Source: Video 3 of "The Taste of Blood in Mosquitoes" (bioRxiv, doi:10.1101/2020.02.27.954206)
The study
The authors ask how female Aedes aegypti mosquitoes sense blood and nectar, using feeding assays, anatomy, RNA-seq and calcium imaging of neurons in the stylet, the needle-like feeding tube that pierces skin.

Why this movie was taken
It belongs to the description of the stimulation method. Whole blood is opaque, so a BioPen microfluidic device was used with the aim of presenting sheep blood only at the stylet tip, away from the neuron cell bodies. The stylet is detached from a female and imaged ex vivo by wide-field microscopy; the genotype is probably Brp>dTomato-T2A-GCaMP6s (calcium indicator in all stylet neurons, brighter when calcium rises), though it is not stated for this movie. Left panel: transmitted light. Right panel: 488 nm fluorescence in false colour (dark blue low, white high; scale 100 to 3750). In these experiments 0.0002% fluorescein was added to the blood to mark the delivery zone, so this panel can show both GCaMP6s and fluorescein. The tip is at the right. Scale bars 25 µm. No clock is printed; the methods give about 2 frames per second per channel and 20 s stimuli, but not this movie's timing.

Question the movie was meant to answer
Where does the delivered blood go relative to the stylet, and does the 488 nm signal change, when and where?

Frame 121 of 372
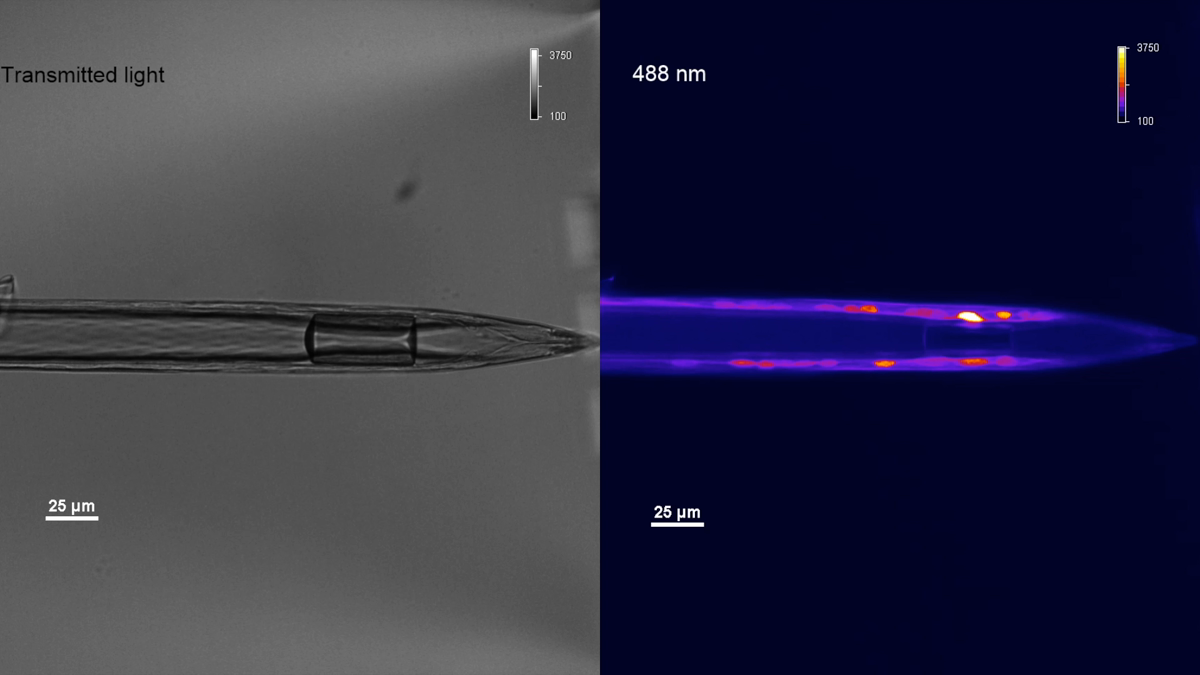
The system is the stylet (labrum) of a female *Aedes aegypti*, a hollow cuticular needle whose central canal carries blood during a bite. Sensory neurons lie in its two side walls. In other work, stylet neurons send dendrites to sensilla at the labrum tip, where the apical and subapical sensilla have pores, and axons to the brain (PMC4549640), and mosquito labral apical sensilla respond to phagostimulants on direct contact (PMC4625056). When a cell is excited, calcium enters and GCaMP6s brightens. The experiment tests whether blood can be confined to the tip, where the dendrites sample it, while the cell bodies stay clear of dye and opaque red cells.

The stylet now appears to be at rest, before blood arrives. Surrounding fluid is clear in transmitted light and nearly dark at 488 nm, with no fluorescein plume. Somata form a row in each wall, starting roughly 70 µm behind the tip; the tapered tip beyond them is dim, as expected if it holds only fine dendrites. Somata differ in brightness, and one is already at the display ceiling. A single frame cannot separate higher resting calcium from stronger expression, overlapping cells or damage from detachment. The sharp-edged, curved-ended body inside the canal is probably a trapped air bubble, which could hinder fluid moving up the lumen.

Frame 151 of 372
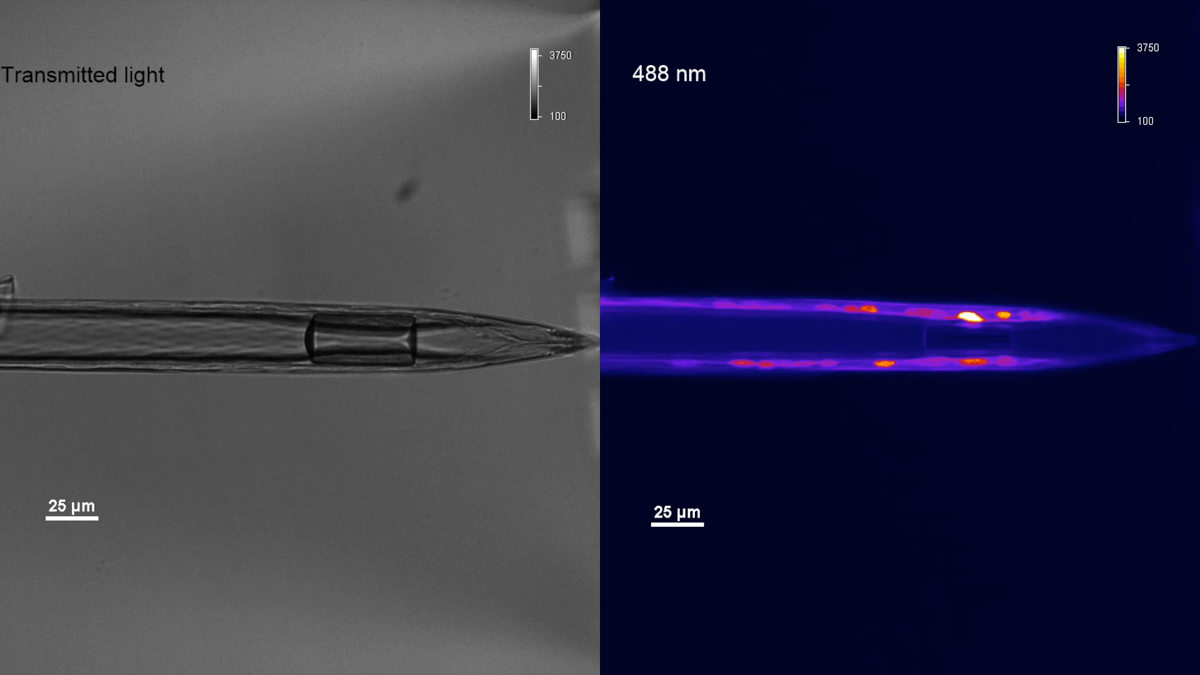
The stylet neurons stay at baseline, and blood has still not visibly reached the tip. Unsaturated somata hold their brightness within about 1-2% across the interval, so none shows a calcium response. A spike between exposures would probably have left a trace: exposures come about twice a second, and in mouse sensory neurons a single-spike GCaMP6s signal decays with a time constant near 0.7 s (PMC5898788).

The brightest soma stays bright for this whole interval, but the interval is only about a second of real time, so tonic firing is as possible as strong expression, overlapping cells or chronically raised calcium from detachment injury. Because that cell is already at the display ceiling, a further rise would be hidden, and the dimmer somata will be better reporters.

The probable bubble in the canal holds its position, so there is no sign of bulk flow along the lumen. The fluid around the tip remains clear and without a fluorescein plume. This steady period gives a useful reference for judging later changes.

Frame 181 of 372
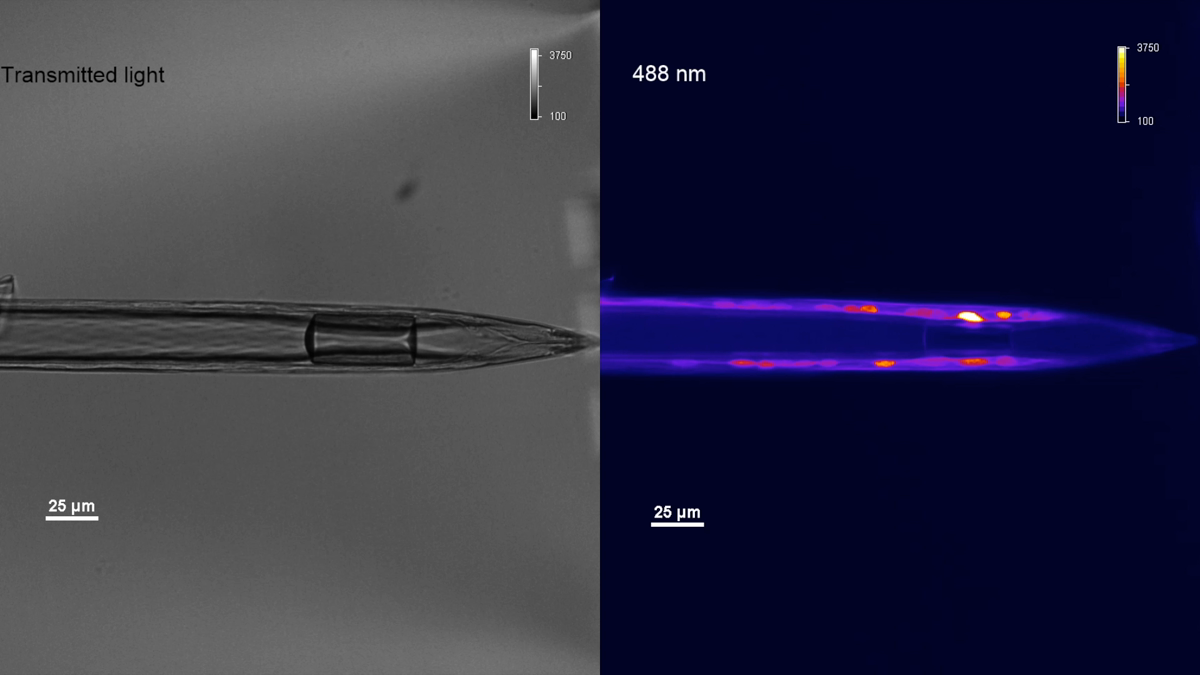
The stylet neurons remain at baseline, and the tip has still not met visible blood. Somata in both walls, including the dimmer ones with room to brighten, keep the same relative intensities throughout, so no cell shows a calcium rise. The dendrite-bearing tip also stays dim, with no red cells or fluorescein plume around it.

This longer baseline shows no bleaching and no climb, but it covers only about two seconds of real time. It therefore sets a clean starting level for each cell without saying much about slower processes, such as calcium overload from detachment. The probable air bubble neither moves nor changes length, so fluid in the canal is apparently still. The silence cannot yet be read as insensitivity to blood, because no stimulus has visibly been delivered.

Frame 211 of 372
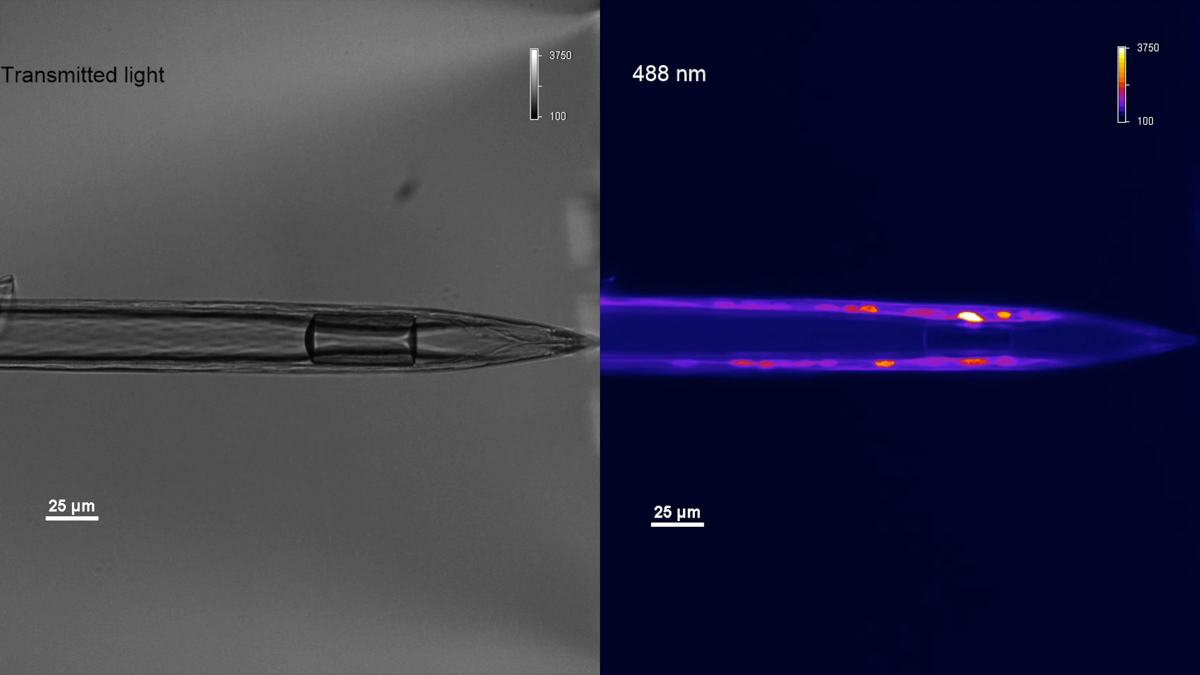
The stylet neurons stay at baseline, and blood has still not visibly reached the tip. No soma in either wall brightens or fades by more than about 1-2%, including the mid-intensity cells nearest the tip that have room to rise. The dendrite-bearing taper also stays equally dim. The fluid around it holds no visible red cells or spreading fluorescein, and the probable bubble has not shifted, so nothing suggests that fluid is being pushed up the canal.

The neurons' uneven brightness is steady over these three to four seconds of real time. That fits differences in indicator level, resting calcium or overlap with neighbours, though spontaneous activity on slower timescales would not show in so short a record. This quiet stretch still says nothing about blood sensitivity, but a later rise well above this flicker, timed to blood's arrival, would be hard to put down to baseline drift.

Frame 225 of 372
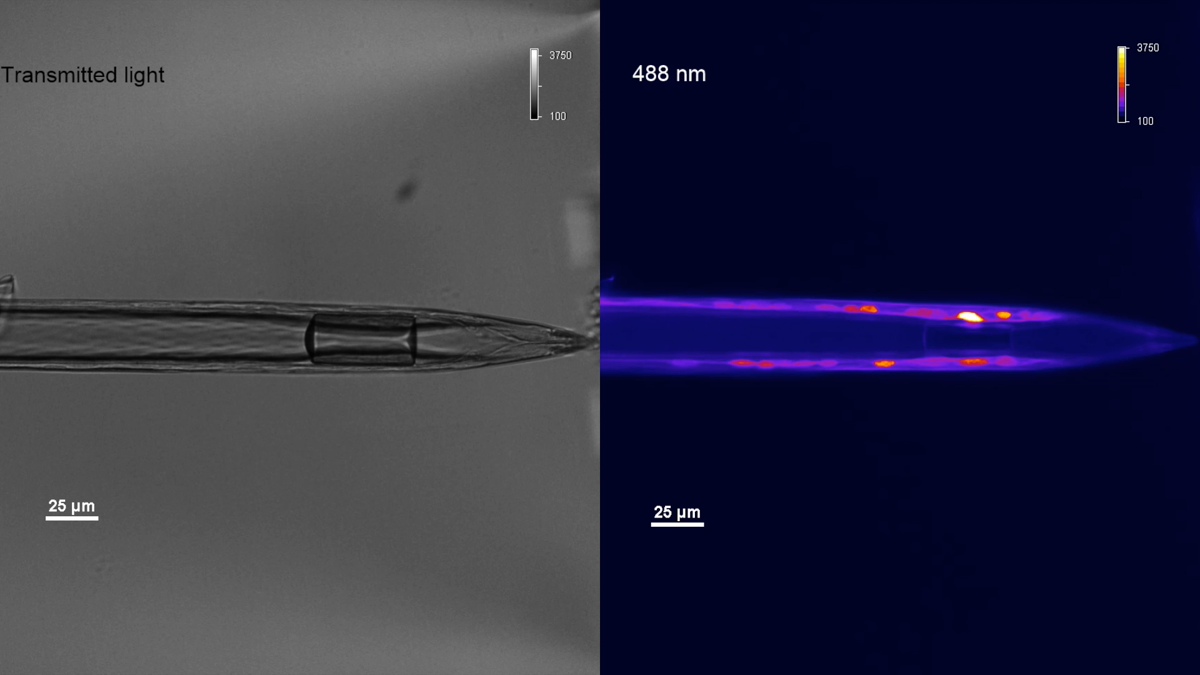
Blood has now begun to reach the stylet tip. A cluster of small, dark-edged bodies appears against the very point and just to one side of it, where the fluid was clear before. At roughly 4 µm across, they fit sheep red cells, which measure about 4-5 µm (PMC5057034). They stay within about 9 µm of the point, with none visible along the shaft or in the canal, and the probable bubble has not moved. So far, delivery is confined to where the dendrites are thought to sample fluid, well ahead of the somata.

The neurons give no answer yet. The 488 nm image shows neither a fluorescein plume nor any change in the somata or taper, but it looks identical to the earlier ones while transmitted light has refreshed, so the two channels are probably exposed in turn and this fluorescence probably dates from just before the cells arrived. It cannot show whether the dye has come with them or whether any neuron has responded.

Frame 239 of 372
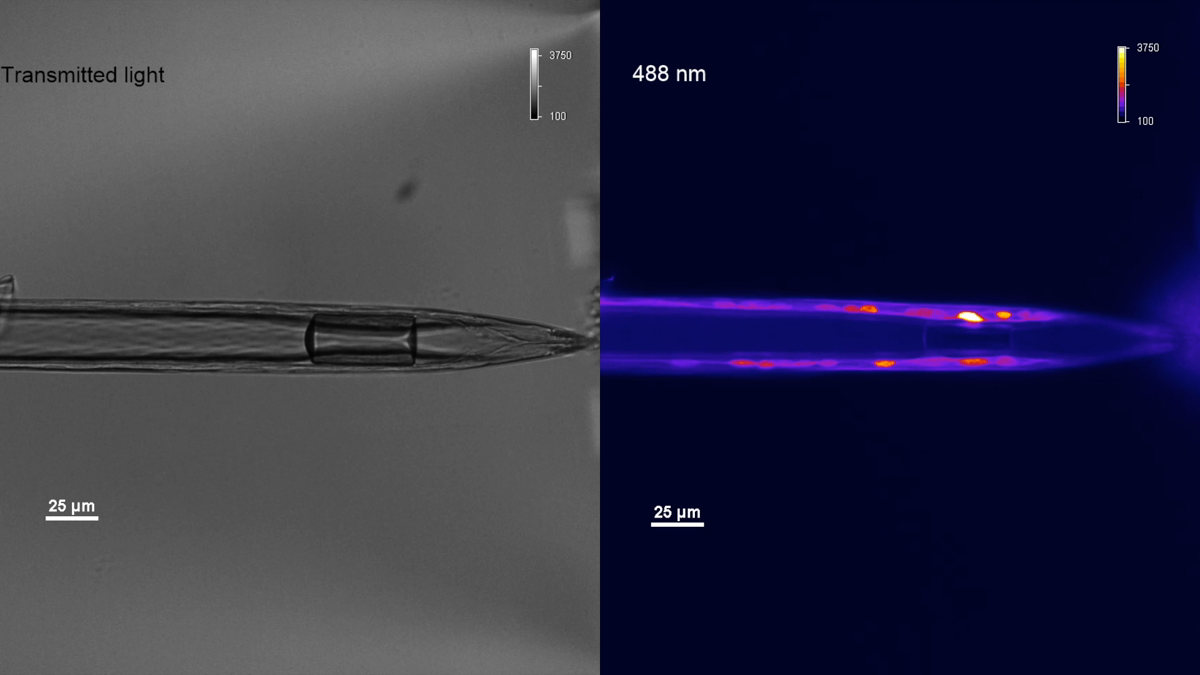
The blood stream now bathes the stylet tip, and its soluble fraction is marked directly: a diffuse fluorescein halo surrounds the point and fades out roughly 15-30 µm back along the taper, farther on the flank where the first red cells appeared. The halo stops well short of the nearest somata, and the fluid around the shaft stays dark, so delivery remains local. The probable bubble has not moved, so blood is apparently not being driven far up the canal.

The somata in both walls keep their earlier brightness, with no clear calcium response yet. The distal taper looks slightly brighter, but this is where wide-field dye glow overlaps it, so dendritic calcium cannot be separated from fluorescein. The somata, outside the halo, are the cleaner readout. The dye has only just arrived, so ligands may still be entering the sensilla; it is too early to call these cells unresponsive.

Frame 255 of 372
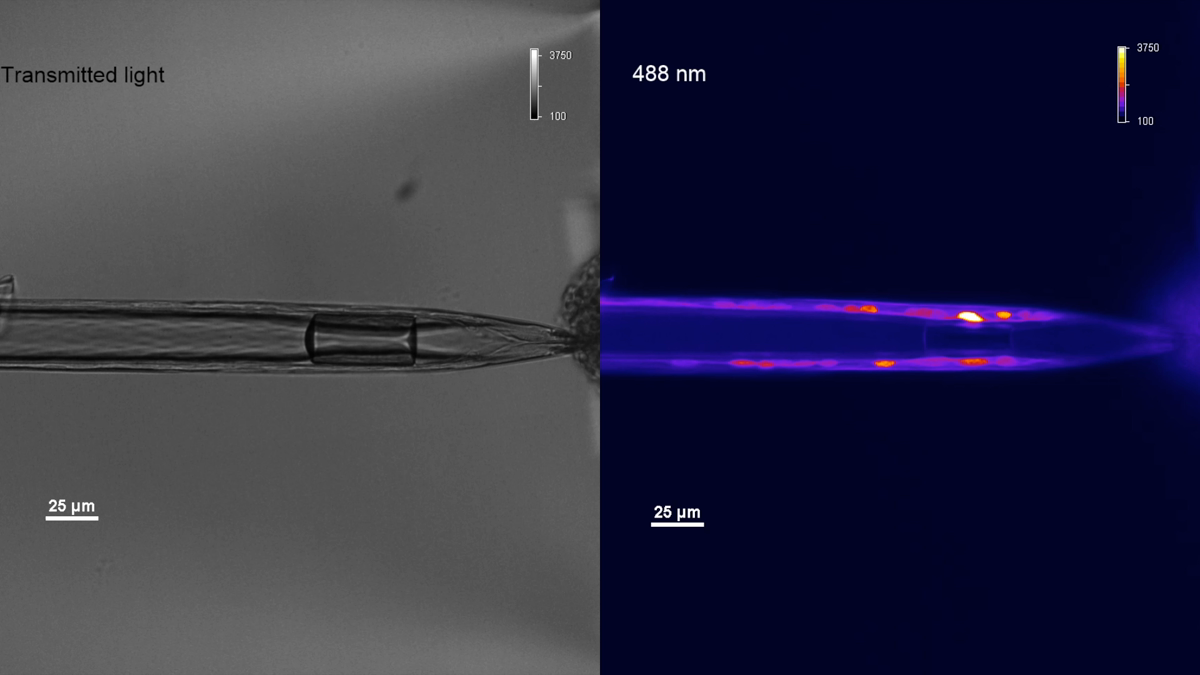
Packed red cells now engulf the stylet point, so the dendrite-bearing tip is exposed to whole blood rather than mainly its dye-marked fluid. The cells build up abruptly into a dome, which then becomes denser while its rear edge advances only about 3 µm. It covers only about the last 10-20 µm of the taper, leaving the somata clear. This nearly steady edge probably reflects the BioPen's balance of outflow and suction. No red cells are visible in the canal, and the probable bubble stays put, so there is still no sign of uptake.

The neurons' answer to this contact cannot be read yet. The halo and somata at 488 nm are unchanged throughout, although the red cells are moving, so the fluorescence is probably a single held exposure that just precedes the dome. For the same reason the order of dye and cells is unresolved: the halo and the dome appear one frame apart, in channels that refresh separately, and may have arrived together.

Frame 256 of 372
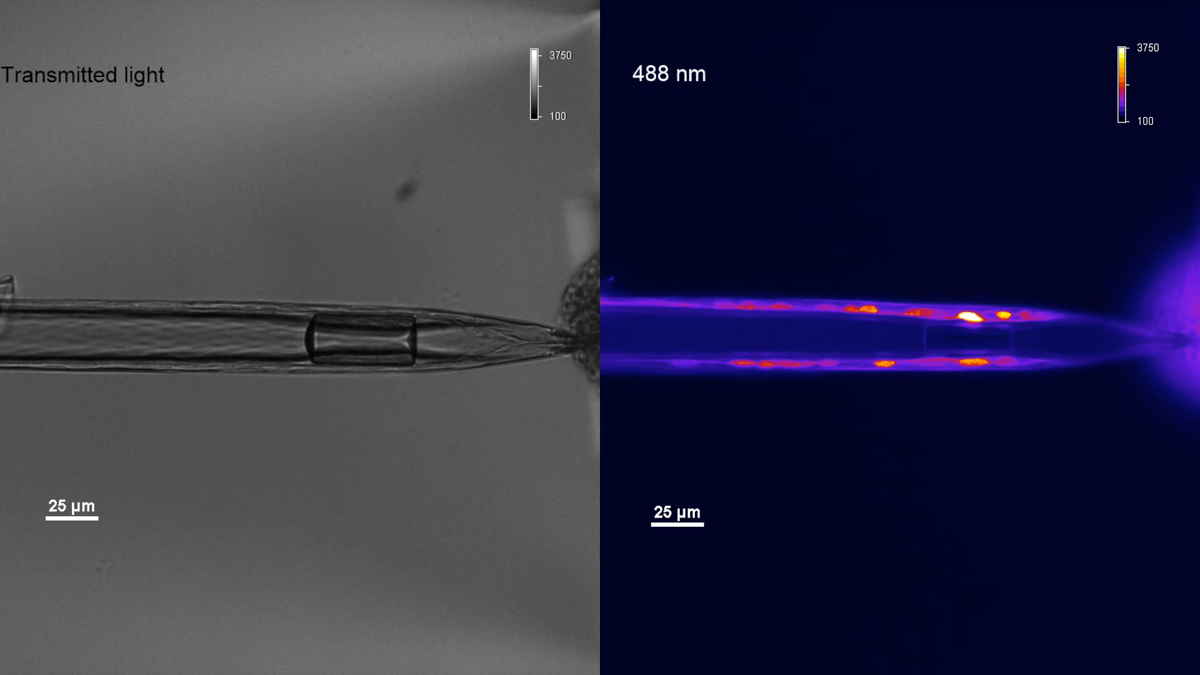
Stylet neurons begin to respond as blood bathes the tip. Somata in both walls brighten by roughly 10-30%, including two or three more than 200 µm up the shaft. The rise is patchy: the soma just distal to the large one in the opposite wall and the dimmest cells far up the shaft barely change, and the canal and outer fluid beside the somata do not change at all. That argues against brighter illumination or scattered dye light, and fits calcium entering selected neurons whose dendrites reach the tip. It follows the first visible dye by one exposure, a little over half a second, although a single exposure cannot show whether it will last.

The blood's soluble fraction surrounds the tip much more strongly: the fluorescein halo brightens sharply into a rounded zone, while its rear edge stops roughly 40 µm short of the nearest somata. The dye is mottled, and the stylet point stands out darker against it, as expected if red cells and cuticle block some light. The fluid beside the shaft stays dark, so delivery remains local.

The red-cell dome did not change during this jump, so the two panels refresh at different times, and the cells seen to pack the tip earlier fall between the last fluorescence image and this one.

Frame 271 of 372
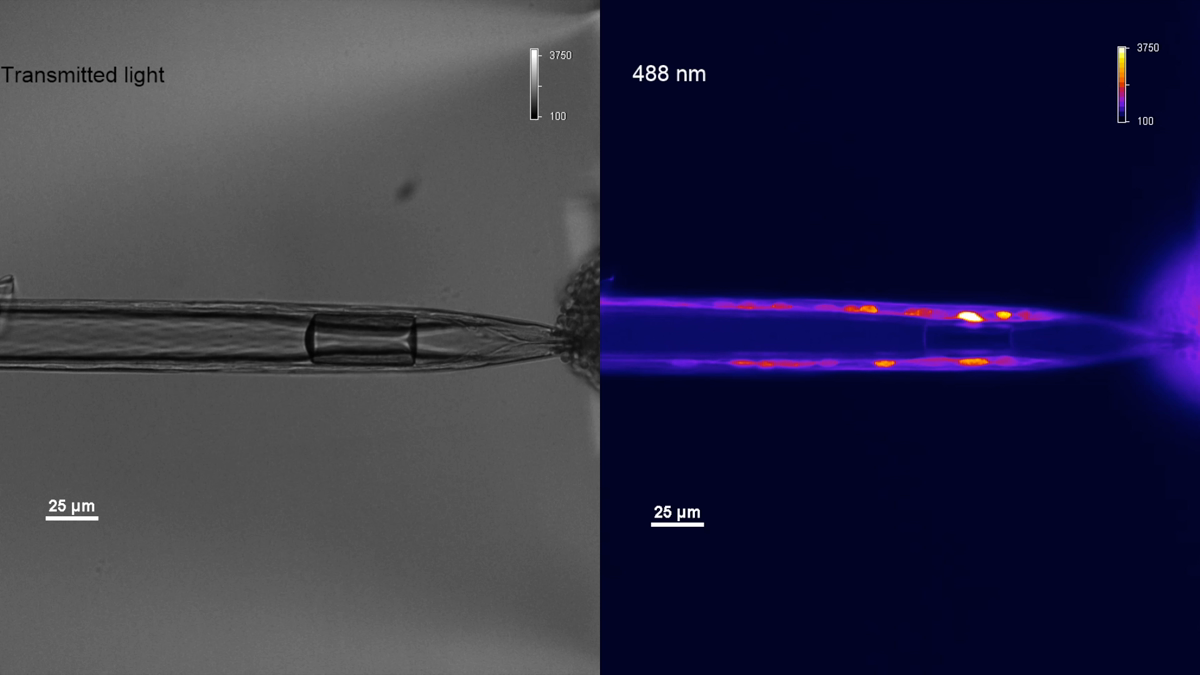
The red cells pack slightly further back around the stylet point. Their dome gains roughly a cell layer, most clearly on one flank, where separate rounded cells now press against the taper. The rest of the rim barely moves, and the shaft stays clear. Blood is therefore probably still being supplied, with device suction limiting its spread, and the dendrite-bearing tip remains immersed while the somata are spared. No red cells are visible in the canal behind the tip, and the probable bubble has not moved, so there is still no sign of uptake.

The neurons give no new information: the fluorescein halo and every soma match the previous frame so closely that the 488 nm image is probably the same exposure, held while transmitted light refreshed. The modest brightening of the somata therefore cannot yet be said to have persisted.

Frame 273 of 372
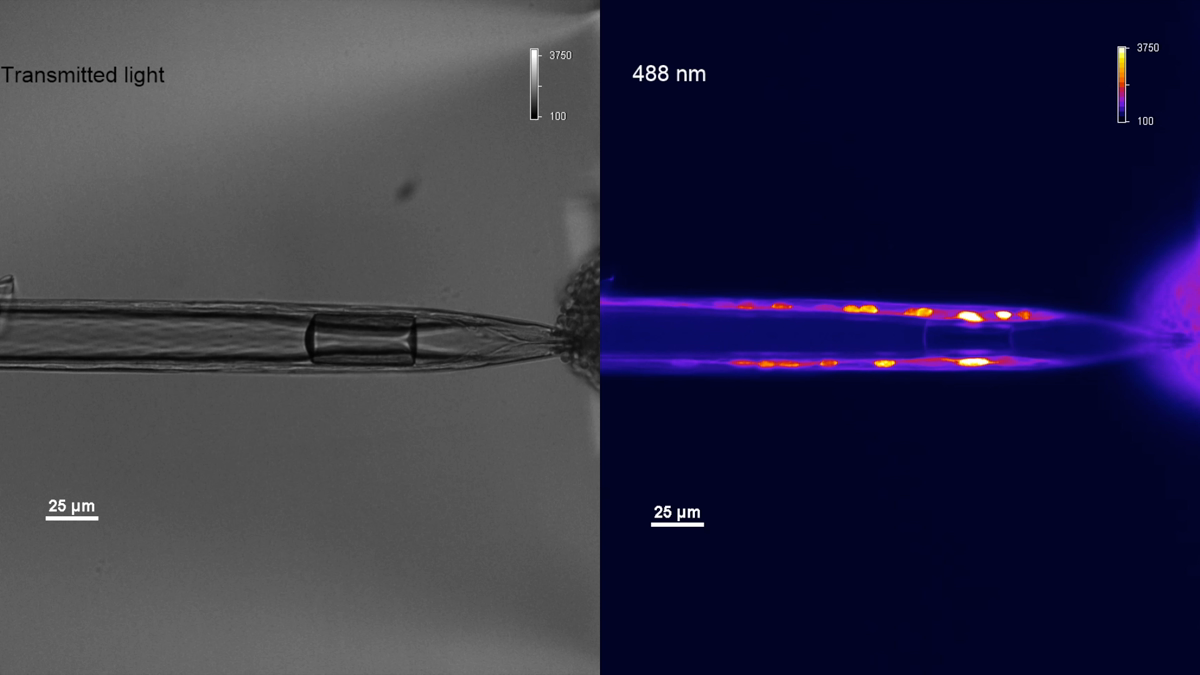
Many stylet neurons now respond strongly to blood, with calcium rising in their somata while blood bathes only the tip. Cells in both walls brighten sharply: the soma just distal to the saturated one and the large soma opposite reach the display ceiling, and several farther up the shaft also rise. A thin process running from that large soma toward the stylet base brightens with it, so calcium is rising in its neurite as well, probably the axon. Probably, ligands reaching the dendrites depolarise these cells, letting calcium into their distant somata.

The rise is selective. The soma just distal to that large cell and the tissue between somata change far less, and the canal beside them not at all, so the modest rise at frame 256 was the response beginning. It is strong two exposures, just over a second, after dye first showed. The fluorescein halo strengthens and spreads back about 5 µm, still ending well short of the somata. Closer to the tip than the somata, the dendrite tracts in both walls also brighten while fluid outside them stays dark, consistent with calcium in dendrites, although glow from nearby somata contributes.

Because this is whole blood, the frame cannot identify the ligand or by itself exclude pressure, flow or osmolarity. In a companion recording, fluorescein-marked water at the tip left the somata at baseline and blood did not, which makes flow and pressure poor explanations. The already saturated soma remains unreadable, and the unchanged transmitted image is probably held over.

